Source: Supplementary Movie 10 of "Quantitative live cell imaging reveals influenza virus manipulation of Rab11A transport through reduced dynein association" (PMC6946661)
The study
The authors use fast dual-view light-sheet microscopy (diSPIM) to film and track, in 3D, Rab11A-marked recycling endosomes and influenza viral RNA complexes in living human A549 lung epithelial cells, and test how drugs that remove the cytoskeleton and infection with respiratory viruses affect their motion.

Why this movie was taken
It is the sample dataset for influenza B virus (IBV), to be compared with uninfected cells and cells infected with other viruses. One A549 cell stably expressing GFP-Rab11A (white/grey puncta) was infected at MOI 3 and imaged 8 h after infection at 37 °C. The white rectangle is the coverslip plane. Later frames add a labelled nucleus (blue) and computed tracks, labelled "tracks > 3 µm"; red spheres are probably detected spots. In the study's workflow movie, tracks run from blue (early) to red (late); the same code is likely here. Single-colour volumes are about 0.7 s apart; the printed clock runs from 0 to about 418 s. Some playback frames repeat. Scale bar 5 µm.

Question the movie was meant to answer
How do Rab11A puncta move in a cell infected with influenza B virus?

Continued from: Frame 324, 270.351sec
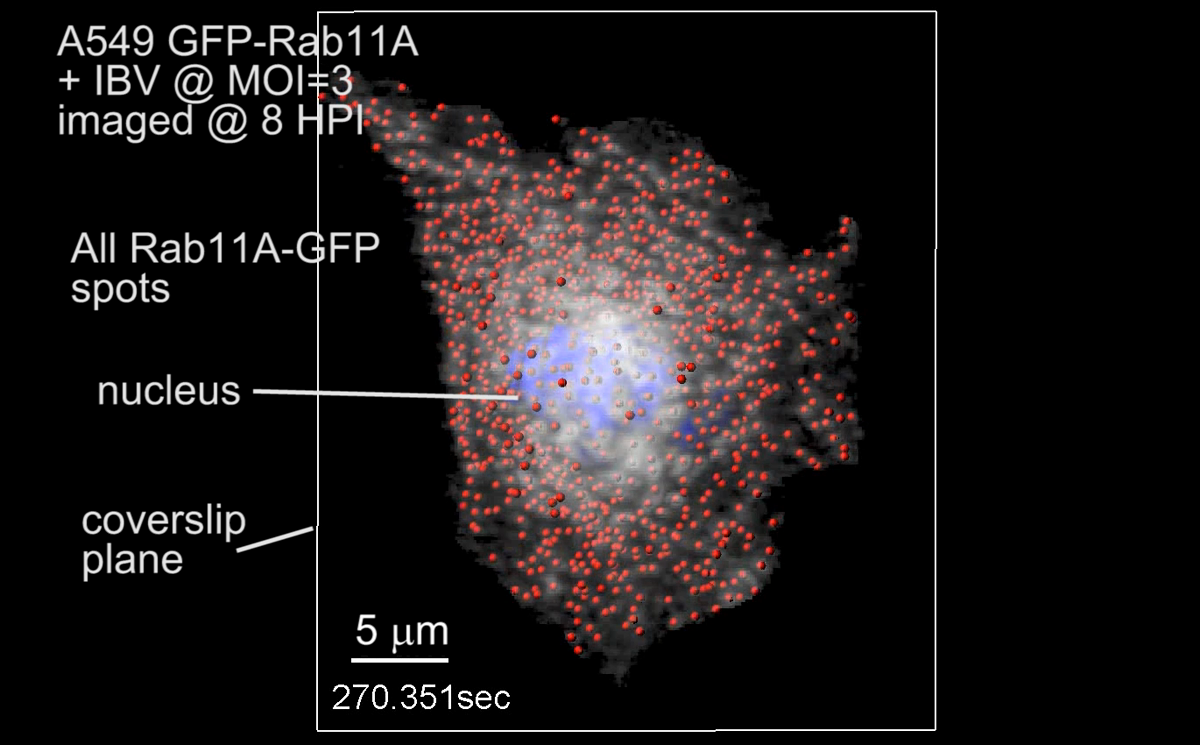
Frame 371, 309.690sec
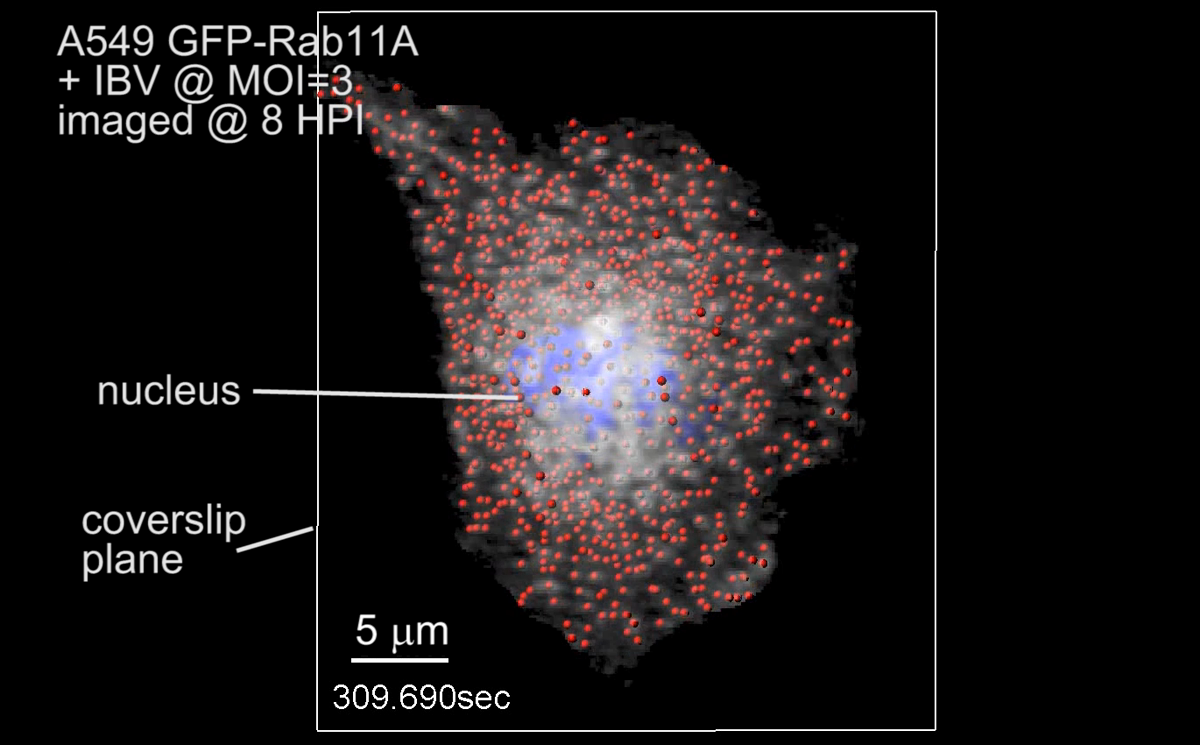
Rab11A endosomes keep exchanging positions for another 39 s without net movement inward or outward, while a compact concentration persists beside the nucleus. The bright Rab11A focus, roughly 1–2 µm across, stays at the nuclear border nearest the upper cell body, where it was already settled by about 240 s, and it becomes more distinct toward 300 s. A detected spot at its core also stays in place while the spots around it rearrange. This partly revives the pericentrosomal idea I had played down: dynein commonly gathers recycling membrane at the microtubule-organizing centre. A single tethered large endosome, a tight cluster, or overlap in depth would look the same, and no centrosome is marked.

Detected endosomes stay about equally numerous in the process, the side lobe and the cell as a whole, so peripheral recycling membrane is not being depleted, even though overall signal has faded slightly. The nucleus itself stays in place. Individual paths, and therefore any effect of influenza B on motility, remain unresolved.

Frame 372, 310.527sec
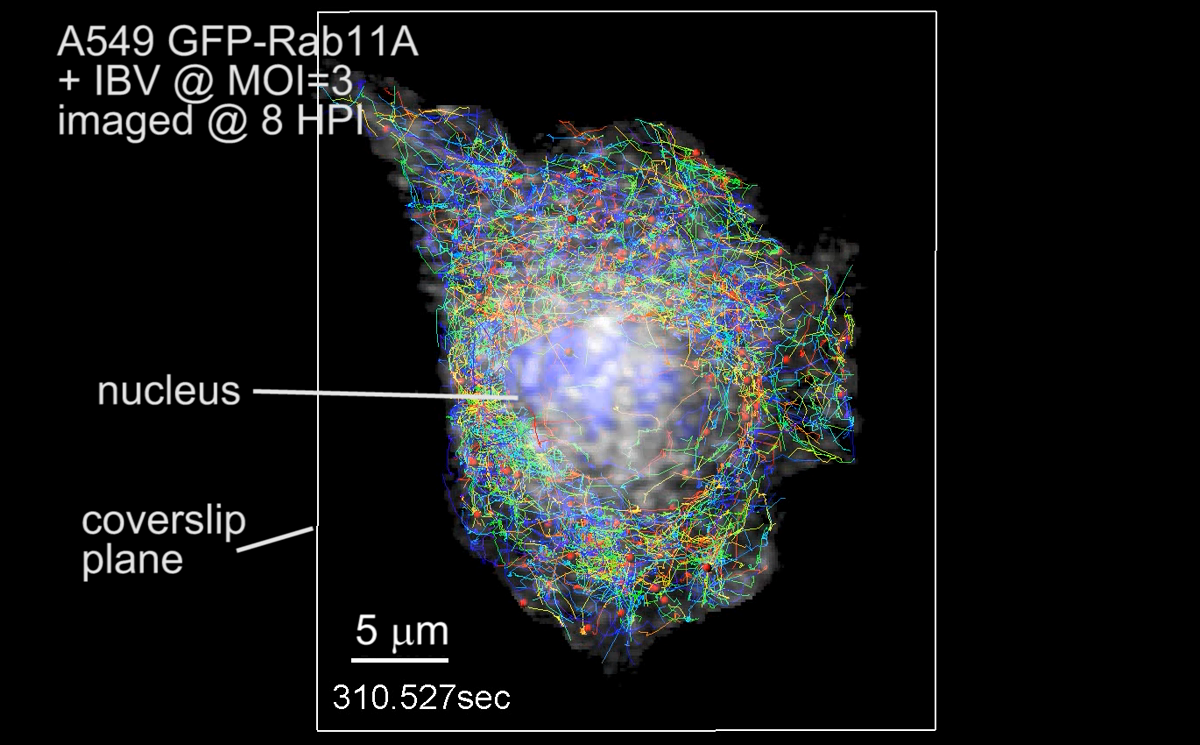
Individual recycling endosomes do travel through this infected cell: computed tracks now overlay the whole cytoplasm, summarizing accumulated movement rather than anything that happened in this 0.84 s. If they carry the later-labelled 3 µm cutoff, influenza B has not abolished longer-range Rab11A movement. Many paths are kinked and cross at all angles, with straighter stretches along the process and paths curving around the nucleus. This fits short motor-driven runs broken by pauses or track switches, probably on microtubules. If the cutoff measures path length, however, prolonged jiggling could also pass it.

Only some tens of spots remain marked, against many hundreds before, so long-track endosomes are probably a minority at any moment. Apparently early and late tracks intermingle in most regions, suggesting sustained motility.

Long tracks leave an almost empty oval that extends beyond the visible part of the nucleus and probably outlines the whole of it. The study's workflow example, a cell with no virus stated, shows the same nucleus-shaped gap, so it is geometry that infection need not explain. Endosomes do lie in the layer over the nucleus, but they seldom enter this long-track set.

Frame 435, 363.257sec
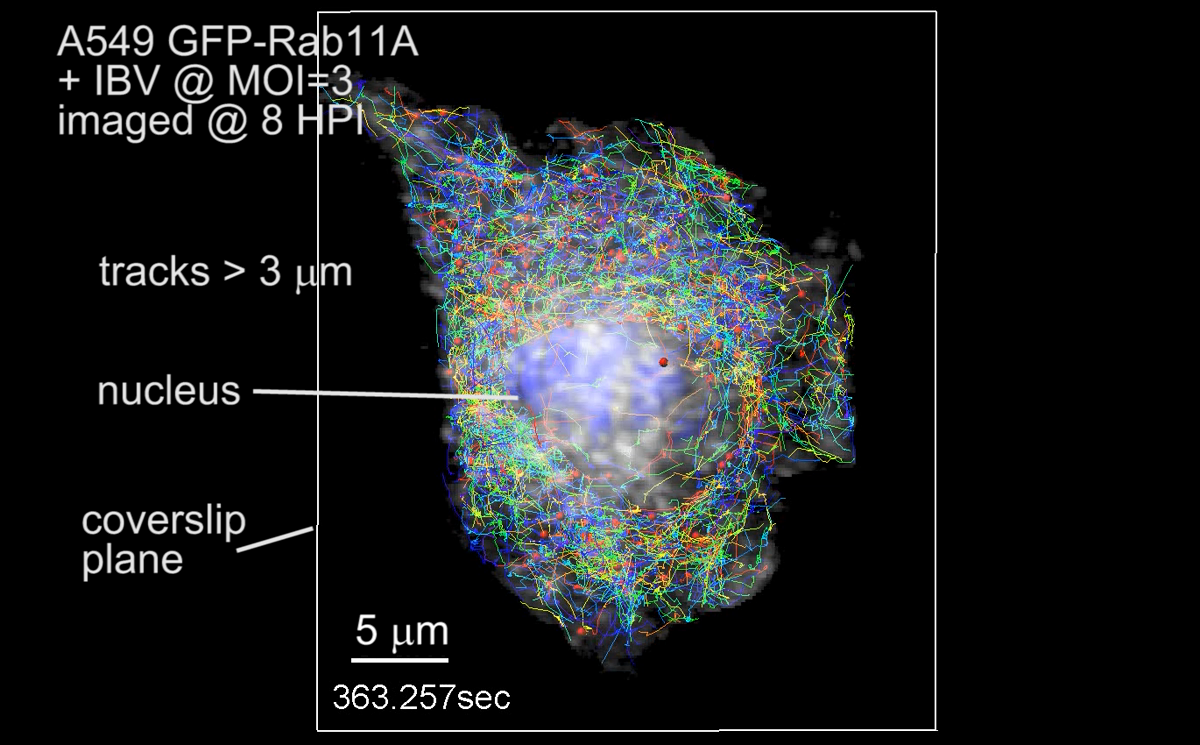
Rab11A endosomes keep making longer-range movements through most of the infected cytoplasm, with a different small set engaged at each moment. The 3 µm label now accompanies the same path network, so these are the long tracks, although whether the cutoff means displacement or path length is still unstated. Some tens of endosomes are marked at a time, and the marked set changes markedly between samples 8–9 s apart in the process, side lobe and perinuclear cytoplasm. At about 1 µm/s, a 3 µm run takes only seconds, so brief motor-driven episodes would explain this turnover; lost identities in the crowd would too.

The network gains no visible paths over 53 s, so it probably spans the whole recording, correcting my reading of it as movement accumulated so far.

A few marked endosomes appear over the nucleus during this interval, including a distinct one at the end, so long tracks are rare there, not absent. The focus at the nuclear border is still present at 363 s, but has shifted by about 0.6–0.7 µm along the border since 310 s. A slowly moving cluster or centrosomal region would fit; in either case it did not disperse.

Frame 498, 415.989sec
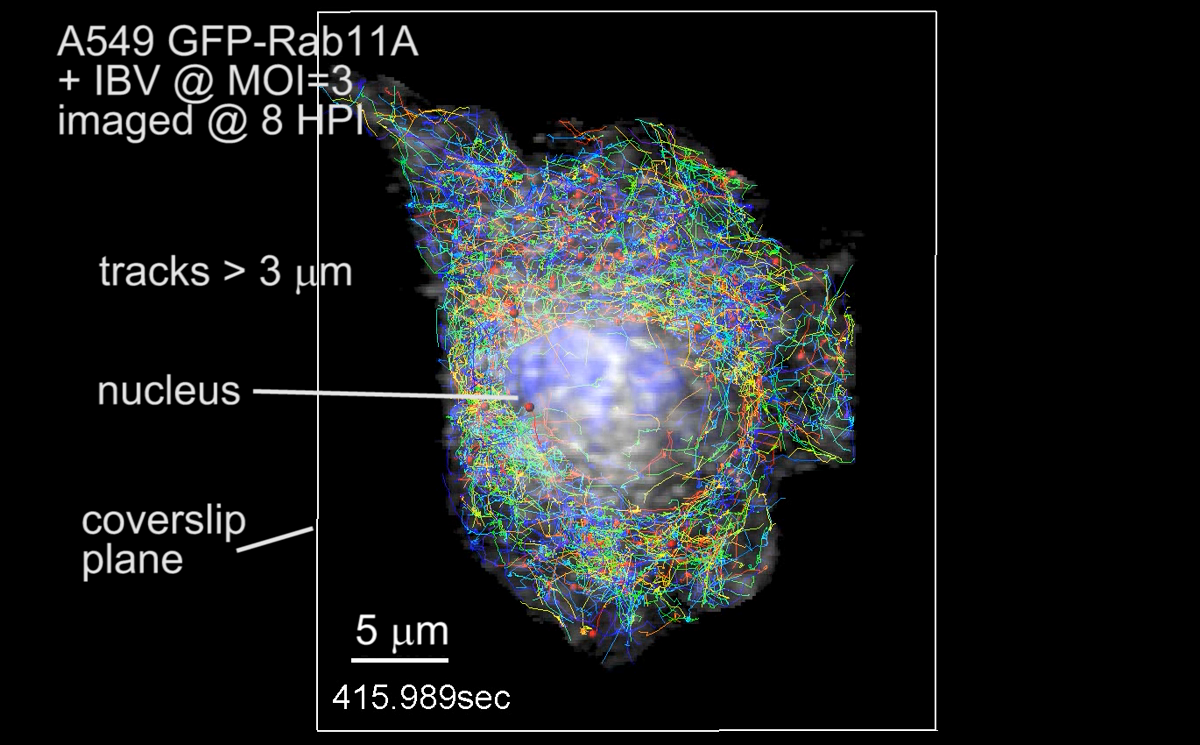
Recycling endosomes continue longer-range movement almost to the end of the recording, with no visible arrest or net shift toward or away from the nucleus. Marked endosomes change between samples 8–9 s apart but still occupy the upper cell body, side lobe and lower cytoplasm. Somewhat fewer are marked at the end, but endosomes starting late have little time to pass the 3 µm cutoff, so I would not call this slowing.

The path network differs by place. The innermost paths on the nuclear side facing the lobe, and those under its lower border, tend to follow the nuclear curve, probably on shared microtubules that bend around it. The denser band just outside them is short, jagged and shows no preferred direction. On the flank away from the lobe the paths form a tight tangle, suggesting frequent turning or local jiggling. One endosome marked at the nuclear edge at 416 s lies beside a late-coded curved path, which fits perinuclear travel.

Influenza B therefore leaves longer-range Rab11A transport possible here; whether it is slowed or rarer requires the uninfected comparison.

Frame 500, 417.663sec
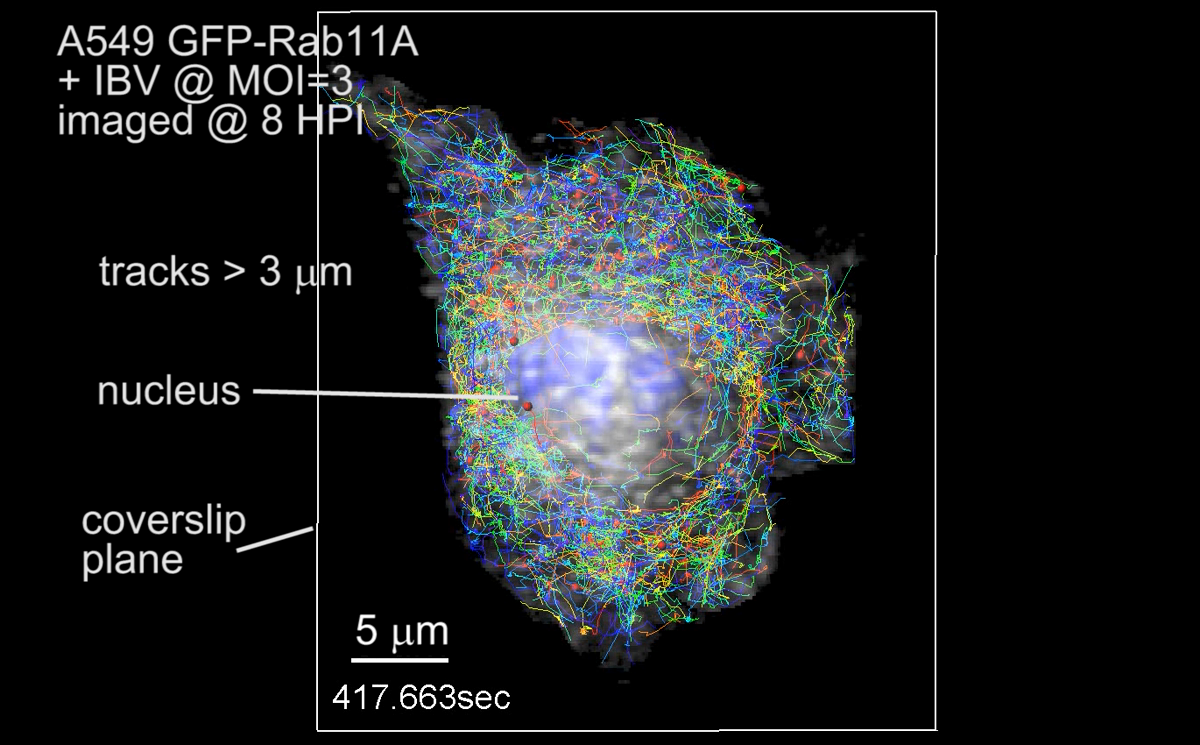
Individual recycling endosomes behave differently at the close of the recording, with some probably moving while others stay put. At the cell margin above the side lobe, a marked Rab11A endosome appears displaced by about 0.8 µm along the edge, toward the lobe, within 1.7 s. At least 0.5 µm/s in projection fits motor transport, probably on microtubules or cortical actin. Another mark beside the nucleus disappears as one appears about 1.5 µm closer to it. A single fast inward step would explain this, but so would two different endosomes.

By contrast, the marked endosome at the nuclear edge and one in the side lobe barely move. I used the former to support perinuclear travel, but it is at present paused or confined. Long tracks can therefore include stationary phases, as expected for stop-and-go transport.

The movie shows that influenza B leaves widespread, multidirectional Rab11A movement in this cell. It cannot show whether runs are slower or rarer than without infection.

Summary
GFP-Rab11A marks recycling endosomes, which normally carry receptors and lipids to the plasma membrane on microtubules and actin; influenza A is known to use them to move its RNA outward. In this influenza B-infected cell, Rab11A puncta filled the cytoplasm to its margins from 0 to 418 s, with the strongest signal around and over the nucleus. The layout held while the fine pattern turned over gradually: about half of it remained after 8–9 s and little after a minute, without visible collapse, large aggregates or net drift. Some structures stayed put much longer, such as a hook from about 75 to 150 s, and were then lost, so holding still was long but temporary. Spot detection at 217 s showed roughly 700 separate structures; about a third stayed within 0.25 µm for 8 s, and their number did not fall. Tracks from 310 s showed paths over 3 µm through most of the cytoplasm, kinked and multidirectional, with only tens of endosomes marked at a time. At 416–418 s, one endosome probably moved 0.8–0.9 µm along the cell edge while others stayed still. This fits a mostly confined population with motor-driven runs broken by pauses, though no motor or filament was labelled.

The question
The movie answers it partly. In this cell, Rab11A endosomes move in many directions and probably alternate runs with pauses, and many are confined for seconds at a time. The tracks at 310–418 s show the longer movements best; the steps at 118–119 s and 416–418 s and the spots at 217–310 s show structures holding still. The long-track set is selected: short tracks are hidden, the cutoff may mean displacement or path length, and crowding can cause identity errors. Speeds and the fraction of directed runs therefore cannot be read. The movie also does not show what influenza B changes, because it has no uninfected cell, earlier infection stage or viral RNA label. The study's other sample movies are not matched controls: the drug-vehicle movie rotates and the respiratory syncytial virus movie uses a 2 µm cutoff. Matched quantified tracks are needed.

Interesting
First, a bright Rab11A focus at the nuclear border persisted from about 240 s to at least 363 s, with a stationary spot at its core until 310 s and a later shift of 0.6–0.7 µm. It may be a pericentrosomal cluster or one large tethered endosome. I am confident of its persistence, not its identity. A centrosome marker with Rab11A would separate these. The nearly track-free oval beside it is probably the nucleus itself, since the study's workflow example, with no virus stated, shows the same gap.

Second, the innermost long paths follow the nuclear curve facing the side lobe and under its lower border, but tangle on the flank away from the lobe. Microtubules may bend around the nucleus on one side and cross on the other. I am moderately sure of the difference. Imaging labelled microtubules with Rab11A, then applying nocodazole, would test it.

Third, a loop 1–2 µm across near 118–140 s, the hook below it, and a curved rod beside the nucleus at about 195–215 s each held their place for 20 s or more. They could be recycling tubules, or endosomes tethered in rows; confidence in their nature is low. A membrane marker at higher resolution would test this.

